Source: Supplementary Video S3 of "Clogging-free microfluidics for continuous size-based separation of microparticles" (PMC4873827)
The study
The authors build a chip in which a diagonal line of SU-8 micro-pillars filters particles by size. A piezoelectric actuator touching the inlet tube can add a low-frequency back-and-forth oscillation to the fluid while the chip stays still. They test it with polystyrene beads and with cancer cells in blood.

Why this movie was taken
It is the test with human whole blood (diluted with phosphate buffered saline) and ethanol-fixed MDA-MB-231 breast cancer cells, which were loaded on the filter before the blood was injected. Single optical microscope view, no fluorescence readout. The pillars (35 × 25 µm, rounded edges, 7 µm gaps for blood work) form the diagonal line. In the paper's design, sample enters from the left and leaves to the right. A title card gives sample flow 0.2 ml/h, buffer flow 0.1 ml/h, actuation 130 Hz and playback at 0.03 × real time. When actuation starts in the clip is not stated. Scale bar 50 µm.

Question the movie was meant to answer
Does fluid oscillation change how the material at the filter and the blood cells behave, and if so, where along the pillars?

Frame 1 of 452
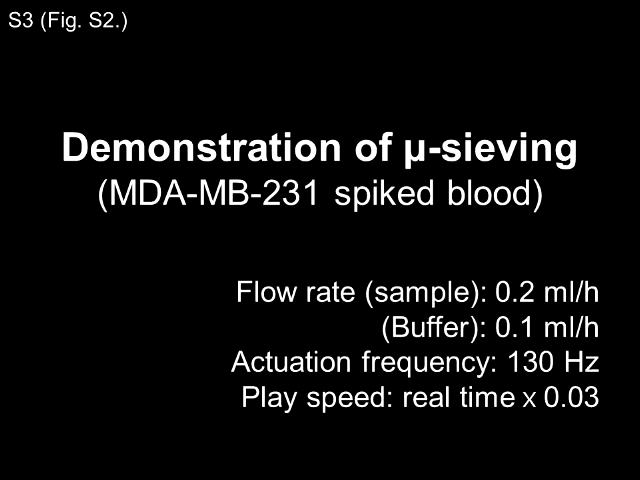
The system pits two kinds of cell against a row of 7 µm slits. Human red cells are discs about 8 µm across but only about 2 µm thick, and their spectrin-supported membrane and fluid, nucleus-free interior let them tilt or fold through gaps narrower than their diameter. MDA-MB-231 breast cancer cells are usually well over 10 µm across and nucleated. Ethanol has coagulated their proteins, so here they should be stiffer than live cells and cannot crawl or remodel their cortex; anything they do will be passive mechanics. White cells fall between, larger than red cells but deformable.

Under steady flow, retained cells are pressed into the gaps, raising local resistance and probably making red cells queue or detour. The experiment asks whether a 130 Hz reversal of the fluid lifts cells off the slits often enough to keep them open, and where along the diagonal this happens. At 0.03 × speed, each 7.7 ms cycle should last about a quarter of a second on screen, slow enough to follow if the recording sampled it finely.

No cells or pillars are visible yet: this frame is the title card, giving only the conditions, so the filter's starting load and flow remain unknown.

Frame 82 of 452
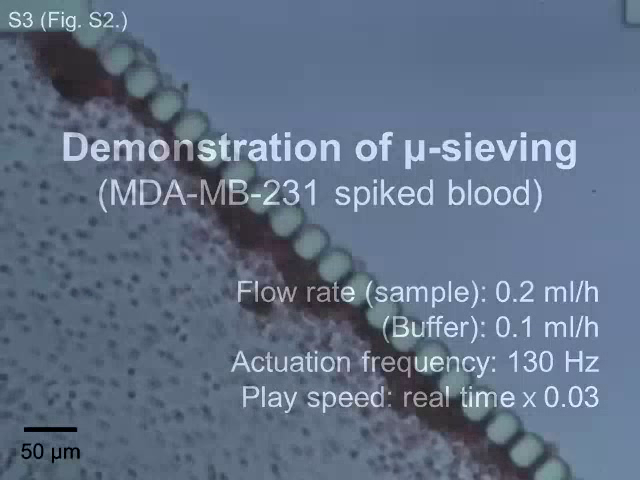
Red cells have piled up against the filter instead of slipping through it. As the title fades, a dense haemoglobin-dark layer, roughly a pillar's width thick and so several cells deep, lines the upstream face of almost the whole visible row. A looser crowd borders it, and separate cells fill the sample beyond. Downstream, the fluid is almost empty apart from a few cells sitting behind the pillars, and none is seen emerging from a slit, so passage has practically stopped.

Since single red cells can fold through 7 µm gaps, the preloaded fixed cancer cells probably plug the slits, and red cells pack behind them into a cake that adds resistance. Red-cell aggregation or clotting could contribute. Thicker lumps in the layer may be cancer-cell clusters, but single tumour cells cannot be identified.

Strong oscillation has not begun. After a slight retreat, the suspended red cells keep their disc outlines and creep along the filter at only one or two micrometres per millisecond, without rapid reversal. The layer shows no loosening. This is the clogged state against which the oscillation will act, although an actuator just starting up cannot be excluded.

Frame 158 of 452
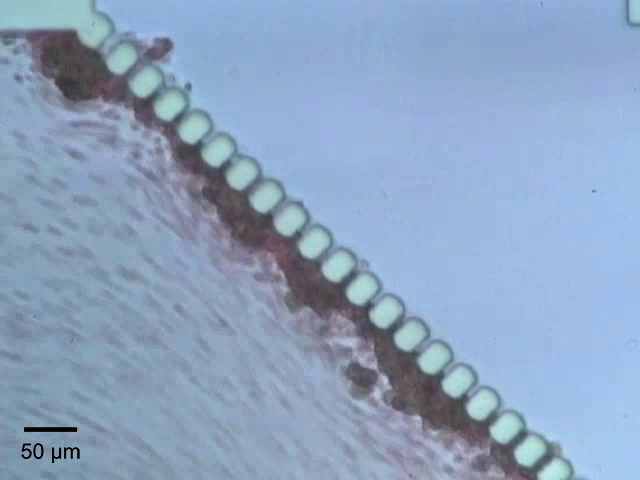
The oscillation has started. Soon after the title cleared, the suspended red cells passed from slow creep with small reversals to full strokes within about ten milliseconds. They now stretch into motion streaks, snap back to discs as the flow turns around, then streak again, in the slowed 130 Hz rhythm. The strokes run obliquely along the filter and shear the outside of the cake. The compact layer against the pillars barely moves and still covers most of the row, so plugged slits and cell-to-cell contacts probably hold it.

The margin is the first part to be moved. A dark clump, several red cells wide, sat still on the border until the strokes began. It has since stepped about 120 µm along the filter, away from the upstream corner, and now rocks beside the next bulge. Back-and-forth strokes added to a net flow probably ratchet it along; it may contain fixed cancer cells.

Near the upstream end, the packing pulled back from the pillars on some strokes. About nine cycles after full strokes began, a reddish plug pushed out of one of the first slits, and it stays out through the turnaround, so red cells have been forced through there. Elsewhere downstream stays nearly empty, so general unclogging has not occurred.

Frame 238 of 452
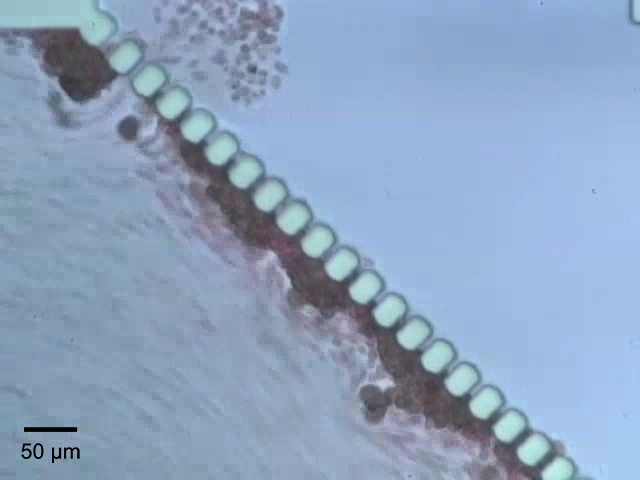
The filter has opened locally: at the upstream end, the first few slits have lost their reddish packing, and dozens of separate red cells now lie behind those pillars. The material came out as a coherent plug that swelled to about 60 µm across, then loosened into single cells over the next few cycles. The red cells were therefore held together weakly, by packing or loose aggregation, rather than by a firm clot.

Large dark bodies stay upstream. One round body, nearly 20 µm across and probably a fixed MDA-MB-231 cell, lifts off a pillar gap and settles back as the flow reverses, while a paler body swings between a slit and the corner clump. The gaps therefore seem to be unplugged for part of each cycle, letting red cells fold through. Each cleared slit lowers local resistance, probably drawing more oscillating flow to that spot.

Farther along, the cake still holds and downstream stays nearly empty; the rocking clump has shifted only some 20 µm more along the filter. Because the redder material left first, the remaining dark layer may hold many of the cancer cells.

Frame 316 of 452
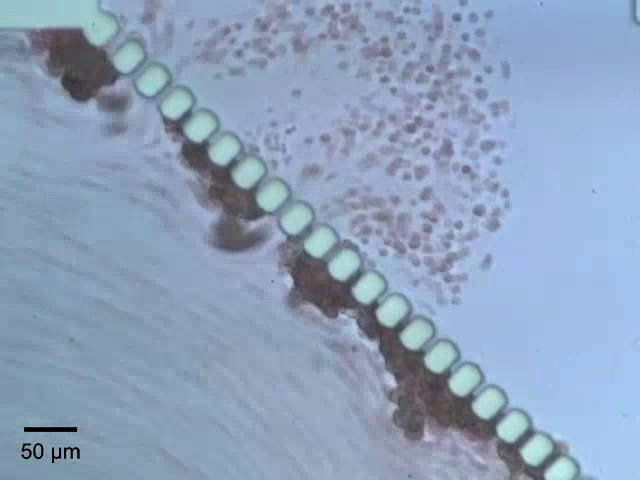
The filter is now passing red cells at two places, and the continuous cake has broken into separate dark islands. Besides the first slits, a bare gap has opened about two-fifths of the way along the visible row. It began when a dark, angular clump lifted off the layer during flow reversal; red cells were squeezed out of the slit beside it within about one cycle, and the reddish packing next to it then washed away. Hundreds of separate red cells have spread downstream, and their streaks fan from this second opening, while the fluid behind the intervening plugged pillars is sparsely populated. Local clearing, not just spread from the corner, therefore feeds the downstream crowd.

The clump, tens of micrometres wide, now leaves the filter altogether on each reversal. It travels up to about 100 µm back toward the upstream corner and out into the sample, then reseats without crossing. It is probably a cluster of fixed cancer cells, too large and stiff for the slits; a separate round body just under 20 µm across swings near it. It behaves like a loose valve plug: reversal pulls it away, and the forward stroke probably drives red cells through. Downstream cells oscillate too, but over shorter distances.

The remaining islands barely move, and the far end stays plugged and mostly cell-free behind, so release is spreading along the row but remains patchy.

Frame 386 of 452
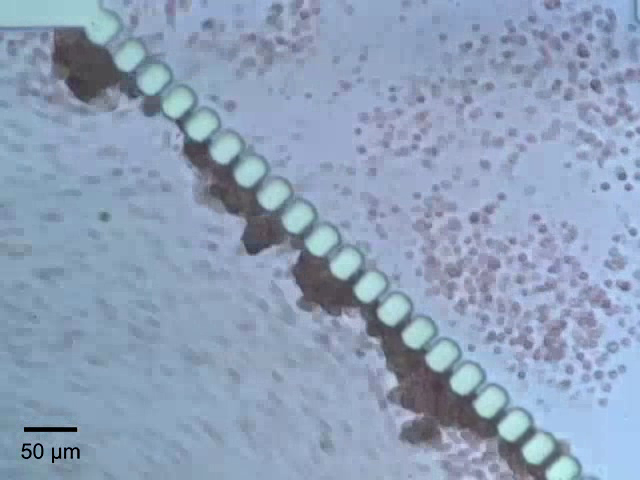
Net passage of red cells is continuing mainly through the two existing openings rather than from clear new ones. Over roughly eleven cycles (about 0.08 s if the drive is 130 Hz), the downstream crowd has advanced 100 µm or more and filled out, far beyond one cycle's local swing. Its leading edge runs continuously along the back of the filter from the second opening. Each forward stroke therefore probably delivers more cells than the reverse stroke takes back, as expected when oscillation is added to a steady through-flow.

The retained material keeps working as leaky valves. At the second opening, the dark clump seats beside the slit, then swings far out into the sample once per cycle. Near turnaround it trails rounded bodies about 15–20 µm across, probably fixed cancer cells, so the swinging material is a loose assembly rather than one solid piece. Upstream, a smaller body repeatedly reseats on a gap.

The other islands remain pinned, and the fluid behind the far end is only thinly populated. Red cells are thus being released during oscillation while these large bodies stay upstream, but the unclogging remains local.

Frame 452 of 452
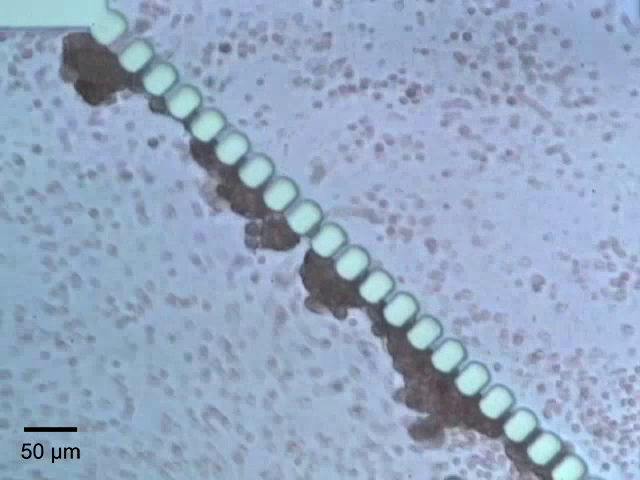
Red cells now populate the fluid behind the whole visible row, including the far end, where they were sparser before. The dark islands capping those far slits are nearly unchanged, and the crowd arrived there as a front moving along the filter, so the cells probably spread from the two existing openings. The dense downstream patch has also loosened into separate cells, suggesting oscillation and through-flow disperse them without persistent clumping.

Weak contacts are now yielding in material that had been pinned. The island beside the second opening splits along a pale cleft and closes again on one stroke after another, in step with the drive, so its near part is becoming a second flap. The dark clump still flies roughly 100 µm into the sample and back each cycle, but it no longer returns to a fixed place: for a few cycles it seats against this island, then finishes beside the island on its upstream side, in a changed orientation and with rounded bodies attached. The upstream island also lifts slightly at its near end, and a few cells appear behind it, so it may be starting to leak.

No large body is seen crossing the pillars. The movie thus supports local, cyclic unplugging that lets deformable red cells through while probable fixed cancer cells stay upstream, though without a longer steady-flow comparison the oscillation's share cannot be measured.

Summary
The system is a sieve in which deformable red cells can fold through slits that larger, stiffer fixed cancer cells should not pass. Times assume the measured 6.6 frames per cycle are the 130 Hz drive, or roughly 1.2 ms per frame.

At frame 82 (taken as 0 s), a cake several cells deep lined the filter, suspended cells crept slowly, and the downstream fluid was nearly empty. Full strokes began around frame 95 (0.015 s). By frame 158 (0.09 s), a border clump had been carried about 120 µm along the filter while the compact layer held, and a reddish plug had pushed out of one of the first slits (frame 155). By frame 238 (0.18 s), that plug had dispersed into dozens of separate red cells. From frame 258 a second opening formed, and by frame 316 (0.27 s) it was feeding hundreds downstream while the cake had broken into dark islands. Red cells reached the far downstream edge around frame 332 in the kymograph. By frame 452 (0.43 s), they populated the fluid behind the whole visible row, while large bodies, probably fixed cancer cells, lifted and reseated upstream, one clump swinging about 100 µm. No large body was seen crossing.

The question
The movie answers partly. Once oscillation starts, material at the filter loosens and red cells pass, first at the upstream end (frames 155 to 238), then about two-fifths of the way along (from 258). The far slits stay capped through frame 452, and the cells behind them arrive as a front moving along the filter from the second opening. Where release occurs is therefore fairly clear within this field.

A causal role for oscillation is likely but not proven. Onset can be seen: for about 0.03 s before full strokes, no cell left a slit and the border clump stayed put; release began about nine cycles afterwards, and large bodies then lifted and reseated each cycle. In the same authors' bead movie, packed small beads also stay still until motion starts and escape soon after. However, the quiet period here is very short, no longer steady-flow control is shown, and through-flow alone might eventually break the cake. Retention of cancer cells is inferred from size.

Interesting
First, the cake seems to hold two materials: reddish packing leaves while dark islands persist. The authors' caption speaks of coagulated filters, with unblocking starting where coagulation is weak; this fits the plug that emerged whole and then fell apart. The islands may be fixed cancer cells held together by contact or residual protein, perhaps with trapped red cells. I am moderately sure the two differ. Labelling nuclei, red cells, platelets and fibrin separately would test this.

Second, two early openings appear to supply most of the passage. Clearing may reinforce itself, because an open slit has lower resistance and draws more flow. Late in the clip the island beside the second opening splits at its edge on successive cycles (frames 396 to 441), as if the opening were being widened. The pattern is clear, but the feedback is a guess. Tracking velocity slit by slit in repeated runs, with different starting loads, would test it.

Third, some downstream cells look smaller, rounder and darker than their neighbours (frame 386). They could be red cells made spherical by squeezing or by contact with residual ethanol, white cells, or discs seen edge-on or out of focus. My confidence is low. High-resolution imaging with a CD45 label, plus free haemoglobin measured with and without actuation, would separate these.

